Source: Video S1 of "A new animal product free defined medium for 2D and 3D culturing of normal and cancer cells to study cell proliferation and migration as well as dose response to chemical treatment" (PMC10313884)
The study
The authors describe a defined culture medium in which serum is replaced by known chemicals and human proteins (attachment proteins, growth factors, insulin, transferrin, albumin). They test it with several normal and cancer cell lines, in flat and three-dimensional culture.

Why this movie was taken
Cultures are usually checked only now and then under a microscope, so the authors filmed routine cultures to follow the cells between checks. This one shows human keratinocytes (KeratinoSens line) in the defined medium, with no drug treatment described. It is a single field in phase contrast, without any fluorescent marker or stain. The microscope was a HoloMonitor M3 with a 10x objective, at 37 °C in a closed culture flask; for routine cultures the methods give 24 h of incubation after seeding before filming. One image every 10 min for a stated 72 h. The file has about 463 distinct frames, slightly more than this implies, so the exact timing is uncertain. No clock or scale bar is visible in the frames seen.

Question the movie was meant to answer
How do keratinocytes behave, singly and in groups, over several days in this medium?

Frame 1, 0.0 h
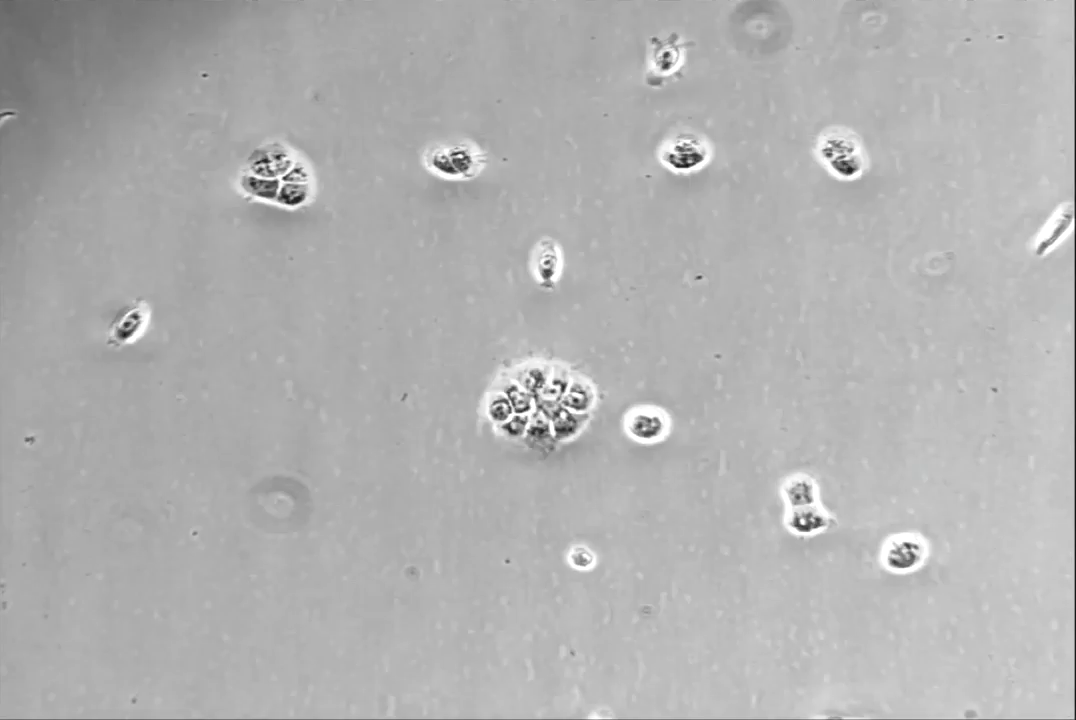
These are KeratinoSens cells, a human keratinocyte reporter line derived from HaCaT, whose reporter is not read out here. Keratinocytes normally grip the substrate through integrins, crawl by pushing out actin-driven lamellipodia, and hold neighbours through E-cadherin junctions and desmosomes, so that they grow as cohesive epithelial islands. Serum usually supplies adhesion proteins and mitogens; here defined human proteins must do so. The movie therefore asks whether cells in this medium can attach, migrate, divide and join up over about three days.

At the start the culture is sparse, probably about a day after seeding. Several cells are single or paired, one island holds about four cells and the largest roughly ten. Within the islands, cells press together along bright, sharp borders, so cell-cell adhesion is already established. At typical HaCaT doubling times, one cell could not yield ten in a day, so the large island probably began as an undissociated clump or by aggregation. Most cells are compact with bright phase halos, meaning they are thick and only modestly spread; a few are elongated or carry short protrusions, and a thin fringe surrounds the large island. The dumbbell-shaped pair could be recent daughters or simply two adhering neighbours. A single frame cannot separate these, nor rounding for mitosis from weak attachment.

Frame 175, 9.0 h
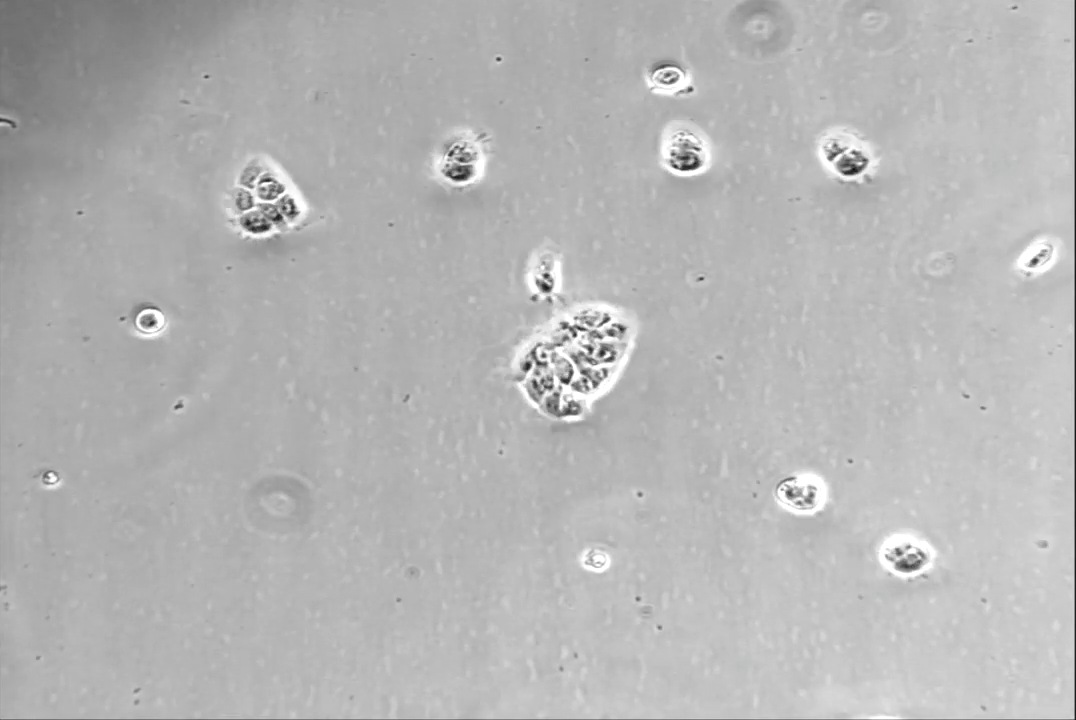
The islands are growing by fusion and probably by division, and they behave as cohesive, motile units. The lone cell beside the large island rounds up at 1.1 h, stays round for about 2.5 h and splits into two lobes at 3.7 h that respread side by side, most likely a slow mitosis. The presumed daughters then stretch a process toward the island, touch it at 5.3 h and lie within it by about 6.1 h, so aggregation is one source of large islands. The island rounds again by 7.5 h, and by 9 h it has elongated and shifted toward the single cell above. Probably lamellipodia at the margin pull while cadherin junctions and cortical tension keep the group compact.

The four-cell island now shows about six or seven cells with no visible partner joining, so division is likely there too, although none was resolved. Small groups mostly stay in place, but the borders within pairs keep changing orientation: cells turn around each other without separating. Other work names rotation as the main motion of paired human keratinocytes (cited in PMC6904747). One cell of the dumbbell pair becomes smooth-edged and round from 8.6 h, which compacts the pair; it may be entering mitosis.

Single cells alternate between elongated and compact shapes. The leftmost is spindle-shaped until 8.6 h, then becomes a haloed sphere by 8.9 h, probably entering mitosis, although retraction could look alike. One small round cell has never spread and may be nonviable.

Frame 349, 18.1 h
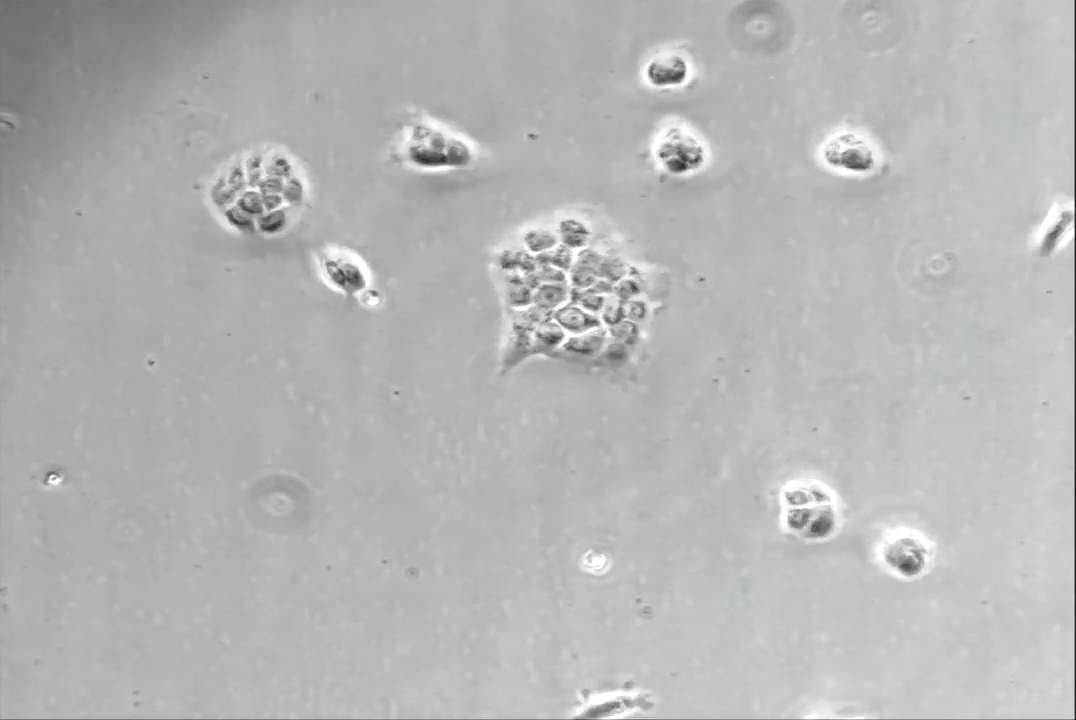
Single cells and pairs are now dividing, and the daughters stay together, so small islands grow clonally as well as by aggregation. The leftmost round cell splits at 9.4 h into two daughters that respread side by side by 9.7 h and remain a pair. The single cell near the top rounds at 9.2 h, elongates at 9.8 h and is two cells at 10.0 h; these also stay attached and turn around each other. Their rounded phases last roughly half an hour to an hour, usual for mitosis. In the dumbbell pair one cell gives off a small bright partner at 9.4 h, the other rounds at 9.8 h, and the group has at least three cells by 10.8 h and four by about 14 h. Other pairs pass through bright, rounded phases between 10.0 and 17.5 h and reach three or four cells without any visible merger.

The large island takes in the neighbouring cell from 9.4 h, is briefly elongated, then rounds into a compact sheet by 15.1 h, consistent with cadherin adhesion and cortical tension reshaping the merged group. By 18.1 h its margin is a broad thin fringe with a pointed corner, probably as lamellipodia pull outward while one edge cell retracts slowly. It now has roughly 25 cells, more than captured cells explain; smooth round cells at 10.4–11.4 h are mitotic candidates. It moves as a unit but keeps changing direction.

The sister pair from the leftmost cell crosses to beside the second island after 16.4 h, much faster than the other small groups. Two small round cells still have not spread.

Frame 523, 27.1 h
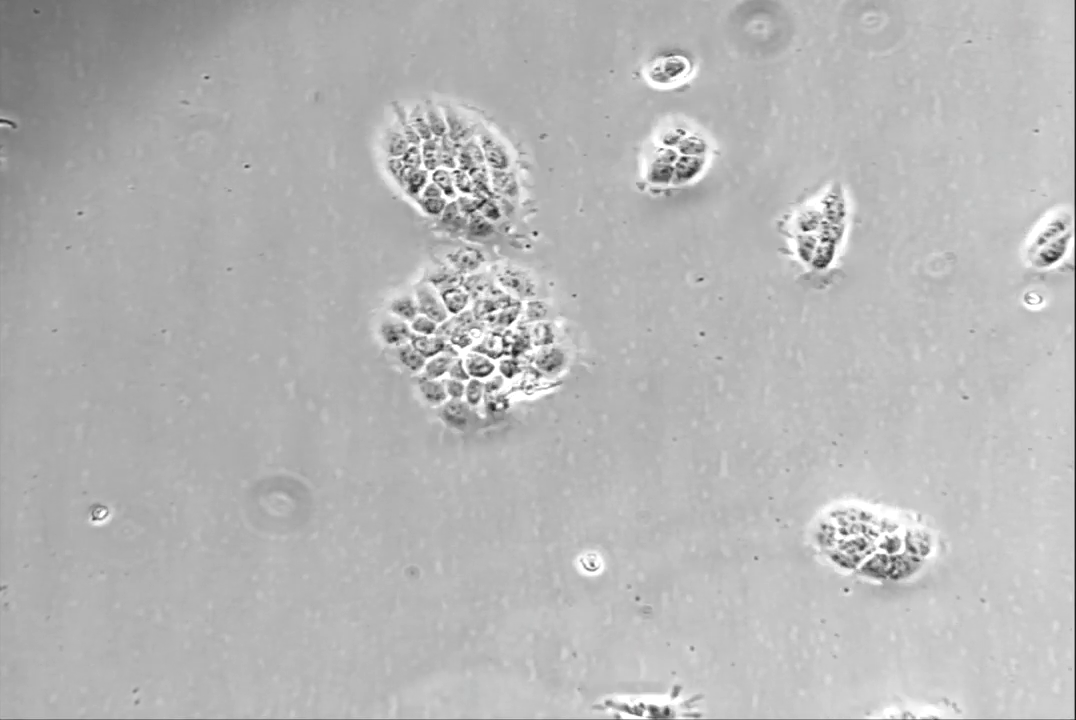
The culture is now consolidating by merger, and whole islands are doing the travelling. The fast-moving pair crawls to the small group beside the second island, touches it at 21.5 h through a thin process, lies along its side by 22.3 h and is part of one rounded group by 22.9 h. That enlarged group meets the second island at about 23.8 h and forms one sheet with it by 25.6 h; the two lower-right groups fuse on the same schedule. New cadherin junctions probably zip such contacts together, then cortical tension rounds the outline.

The large island loops away and back, ending almost touching the merged one. At 24.1 h it has a broad fringe on the side facing that neighbour and a taut, smooth opposite edge, and it then moves fringe-first. Its polarity therefore persists for hours; this need not be attraction.

Division continues in the small groups: rounded cells appear in one lower-right group at 22.8–23.7 h and in the far upper-right group at 24.9–25.7 h, and upper-right groups gain cells without visible mergers. One round cell drifts steadily across the field, suggesting it is unattached. Bright, granular cells inside the large island, and an elongated granular body at its edge by 26.8 h, could be dying, rounded or piled up.

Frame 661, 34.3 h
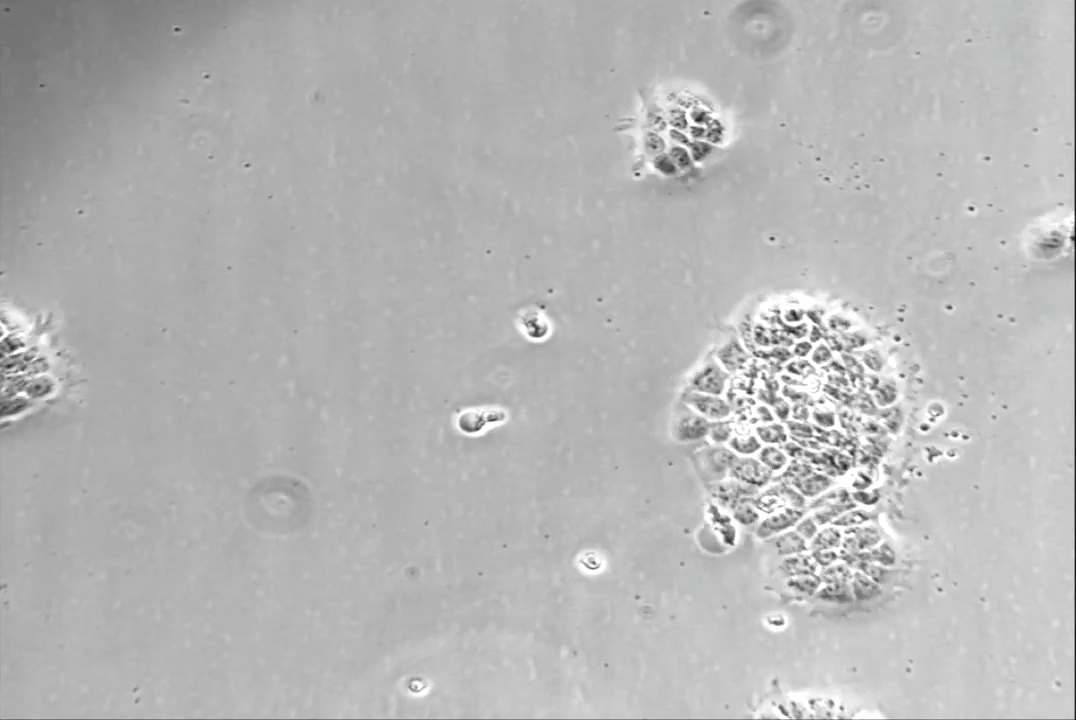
The two large islands have become one epithelium, which then travels and captures another island. They join by 28.3 h, and by 30.7 h the waist between them has largely filled in. Narrow, elongated cells lie across the old seam, then it becomes hard to find, probably as new junctions form and cells rearrange. The sheet next moves toward the lower-right island, which approaches slightly. They are joined by 34.3 h, with a constriction still marking the junction. The middle-right group reaches the sheet and disappears between 28.3 and 29.5 h, probably absorbed; the two upper groups also fuse by 30.7 h. Small groups can therefore migrate substantially.

Cohesion is not absolute: two compact cells or tight pairs appear at the sheet's edge at 28.3 and 30.7 h and stay behind, probably shed. Granular fragments gather near one end of the seam, then along the advancing edge, suggesting that dying cells are extruded. The drifting round cell nearly stops after 31.9 h, so it may have gained weak attachment.

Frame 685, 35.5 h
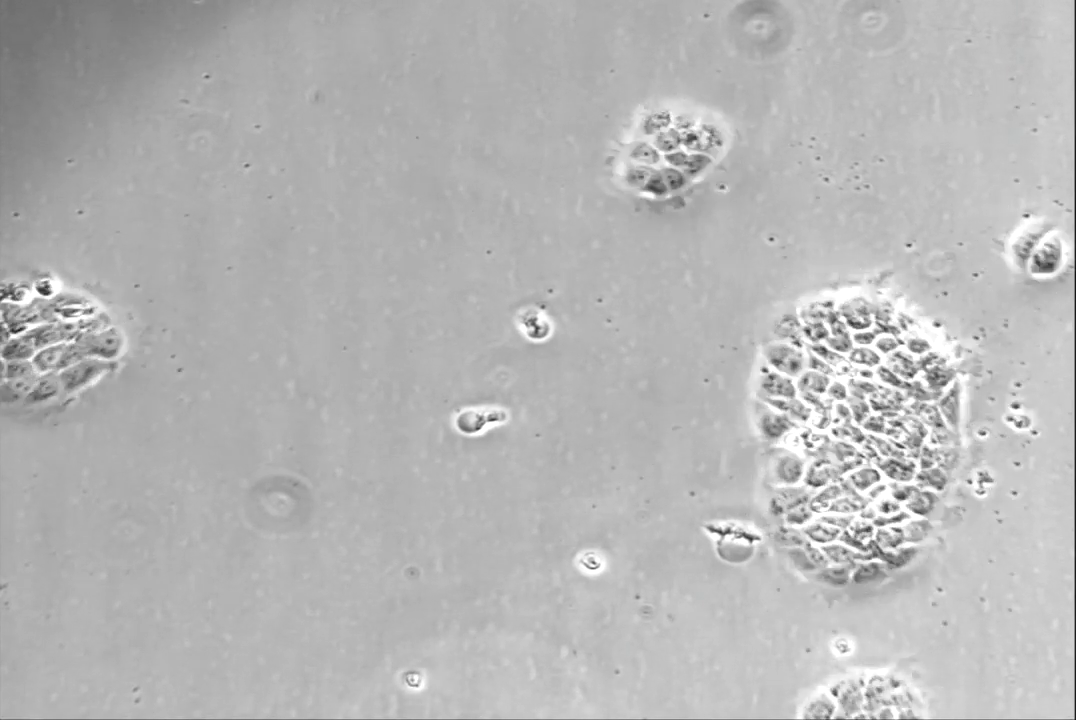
The merged epithelium is erasing its latest seam while it migrates away from the cells at its trailing edge. The constriction is still clear at 34.5 h, but cells stretch across it by 34.7 h and the outline is a nearly smooth oval by 35.3 h. Junctional tension probably pulls the notch closed while neighbours rearrange; this takes about an hour, so no growth is needed.

The sheet advances about three cell widths while nearby isolated cells stay fixed, so this is true collective migration. The compact body at its rear, with a smooth, bleb-like bulge, detaches and stays behind, probably a weakly attached or dying cell. The granular fragments ahead move with the front, so I now think they are pushed or tethered, and their position alone does not show extrusion there.

A neighbouring island crawls in from the left, and two cells arriving at the right edge press together into a pair, which is contact formation rather than division.

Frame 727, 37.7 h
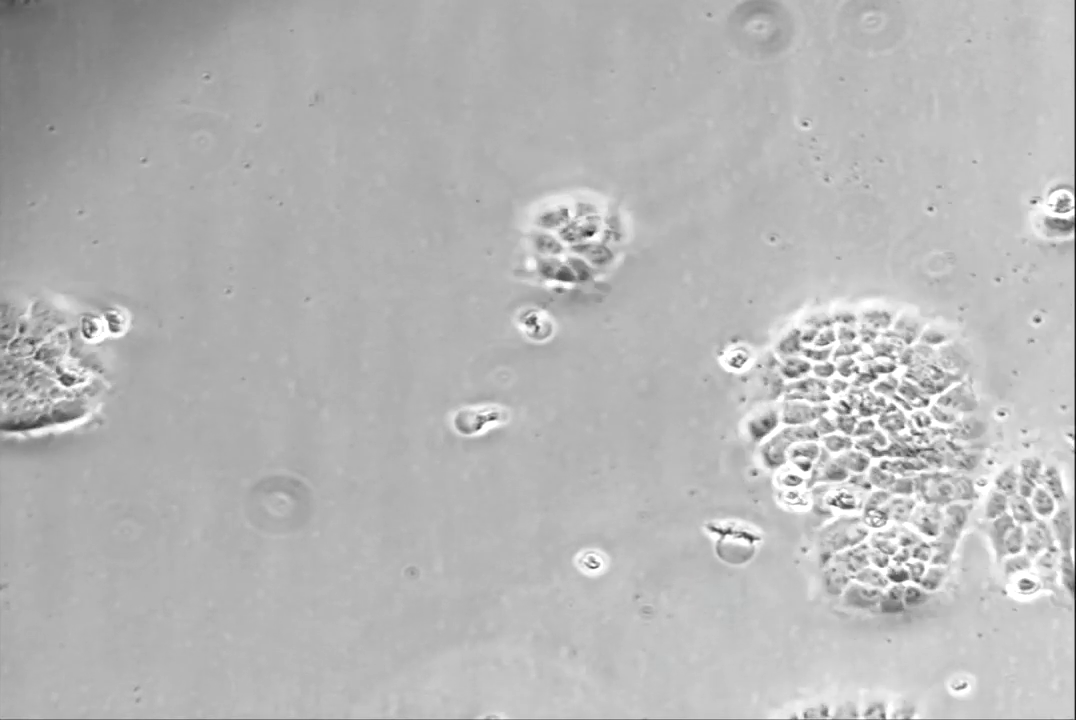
The large epithelium is remodelling under uneven traction while shedding or rounding up some cells. By 36.3 h its smooth oval has become kidney-shaped, with a notch on the left, a taut opposite edge and fans of elongated cells. Divergent pulling by its two lobes, balanced by cortical tension, could explain this. Bright rounded cells gather at the notch and later lie across the sheet; extrusion, piling up and mitosis all remain possible. Another compact cell separates from the upper left margin by 36.0 h and stays behind.

An island enters from the right from about 36.9 h and touches the sheet by 37.7 h, above a concave gap, but fusion is unproven. Nearer the top, one cell of the pair at the right edge rounds up at 37.6–37.7 h, a candidate for mitosis. The upper island crawls about four cell widths toward an isolated, stationary cell. The left island advances until 36.3 h, then backs away, leaving two rounded cells at its margin: its polarity has reversed.

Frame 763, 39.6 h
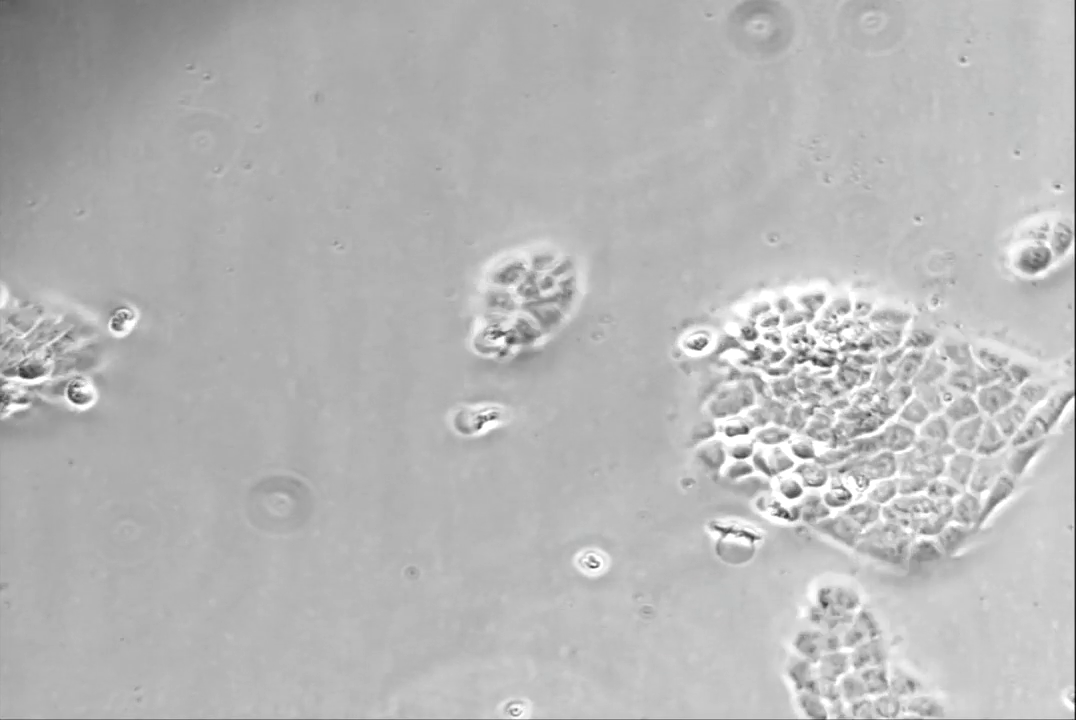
The large epithelium has fused with the island that entered from the right, settling the contact I called unproven. The gap narrows by 38.0 h, and by 38.6 h one nearly oval outline encloses both groups; the left notch also fills. New junctions and rearrangement fit this speed better than growth.

The sheet then comes under opposing pulls. Its left margin advances while its right side draws into a corner reaching the field edge, with taut borders and elongated cells along the lower one. An attachment or leading cells out of view may pull there. Right-hand cells look broad and thin, while upper-left cells remain small and crowded. Several lower-left cells become brighter and rounder by 39.6 h, probably contracting or piling up; mitosis is possible.

Division does occur in the small upper-right group: the cell that rounded up stays a haloed sphere until 39.0 h and is two cells by 39.3 h, making three with its neighbour. The upper island captures the stationary cell around 38.3 h and carries it onward. The left island retreats until about 38.6 h, then readvances as its two rounded cells separate. Another island approaches from below, but a gap remains.

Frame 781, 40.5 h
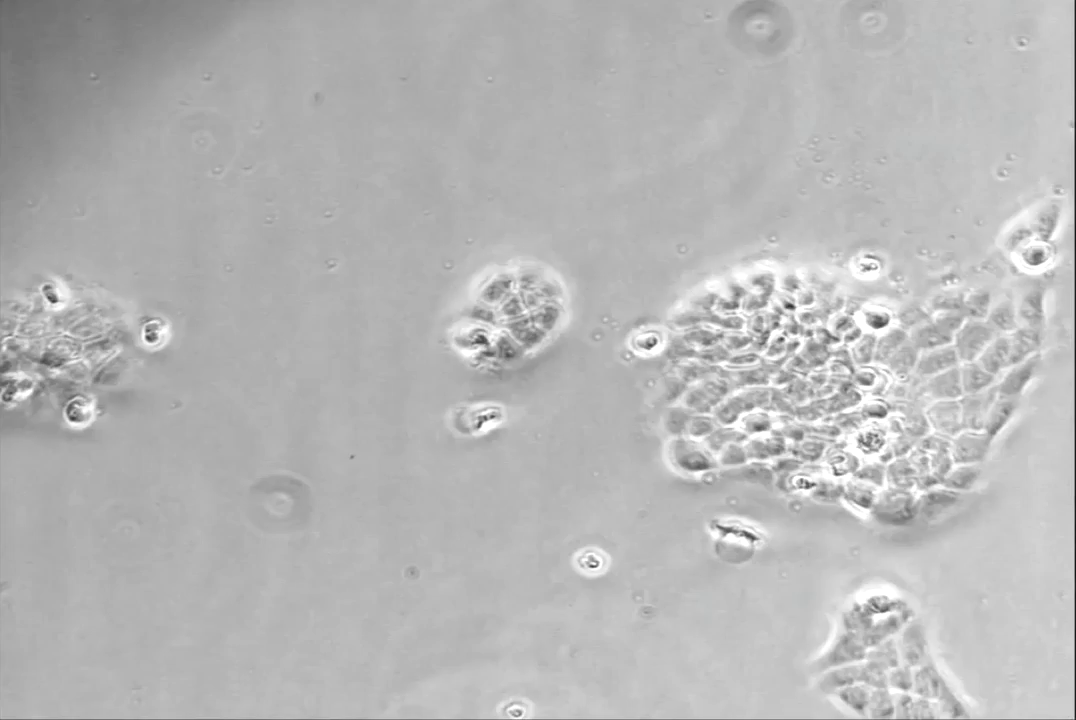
The large epithelium is giving up its right-hand anchorage while its crowded left half keeps advancing. The left margin moves about two cell widths while isolated cells nearby stay put, and the right corner leaves the field edge only at about 40.5 h. The lower margin also pulls in, so this is probably adhesion release followed by contraction. The corner now lies against the small upper-right group, but a junction is unproven.

From about 40.2 h, bright rounded cells line up where small, crowded cells meet broad, thin ones, possibly the former fusion seam, and a notch opens at its upper end. They appear before the corner withdraws, so recoil alone cannot explain them. Local tension, piling up or extrusion could. The bright lower-left cells have largely flattened without clear daughter pairs, favouring transient contraction over mitosis.

One compact cell emerges at the upper margin, while another travels just ahead of the left front. The lower island stops closing in, and its gap widens. The left island advances slightly, its margin still studded with rounded cells.

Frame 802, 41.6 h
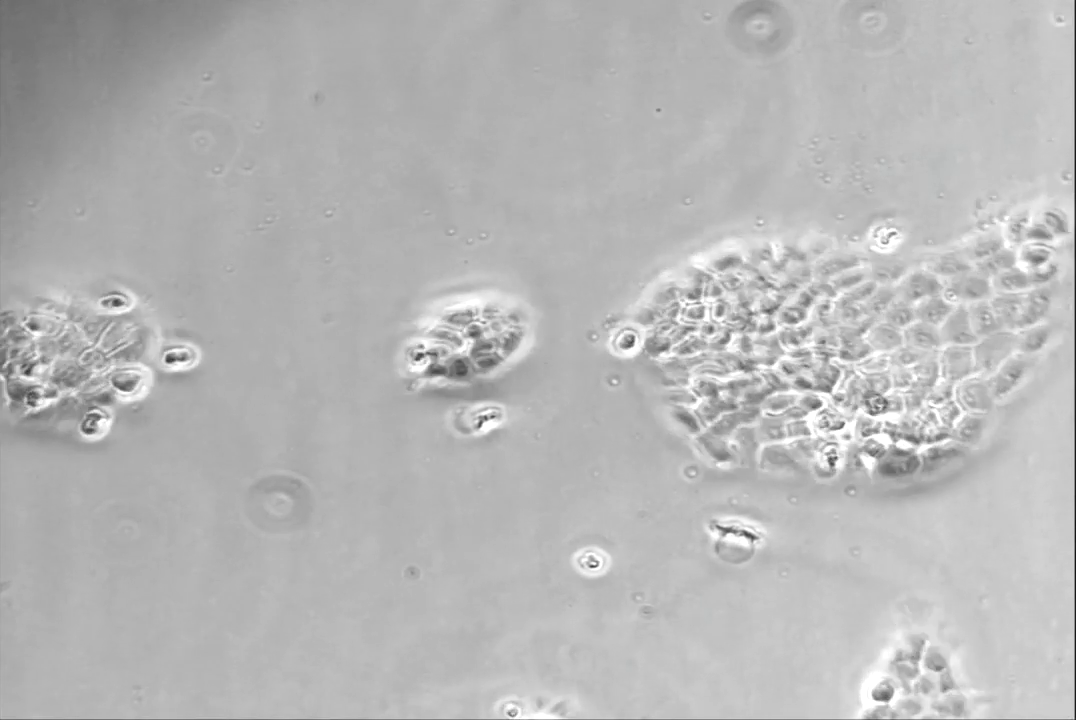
The large epithelium has gained a new right-hand anchorage by joining the small upper-right group, supporting the junction I called unproven. By 41.6 h, cobblestone cells run continuously into that group, and the taut right border has become more convex, suggesting that tension has eased.

A lower-left edge cell divides without leaving the sheet. It rounds at 40.7 h, stays spherical on a stretched strand to 41.0 h, and at 41.1 h is two cells, one already spreading and one still haloed; by 41.5 h two cells lie flattened side by side along that margin. An edge cell can therefore give up most of its spread area for mitosis and regain it within about half an hour.

The line of rounded cells between crowded and broad cells mostly disperses by 41.2 h, and the notch at its upper end becomes shallow. That favours temporary bunching over wholesale extrusion, although granular, possibly dying cells persist near the lower margin. The left front narrows and reaches the compact cell ahead of it. The cell at the upper margin moves outward and turns granular, as a shed, dying cell might. The upper island moves left, leaving its stationary neighbour behind; the left island advances with its rounded cells, while the lower island retreats.

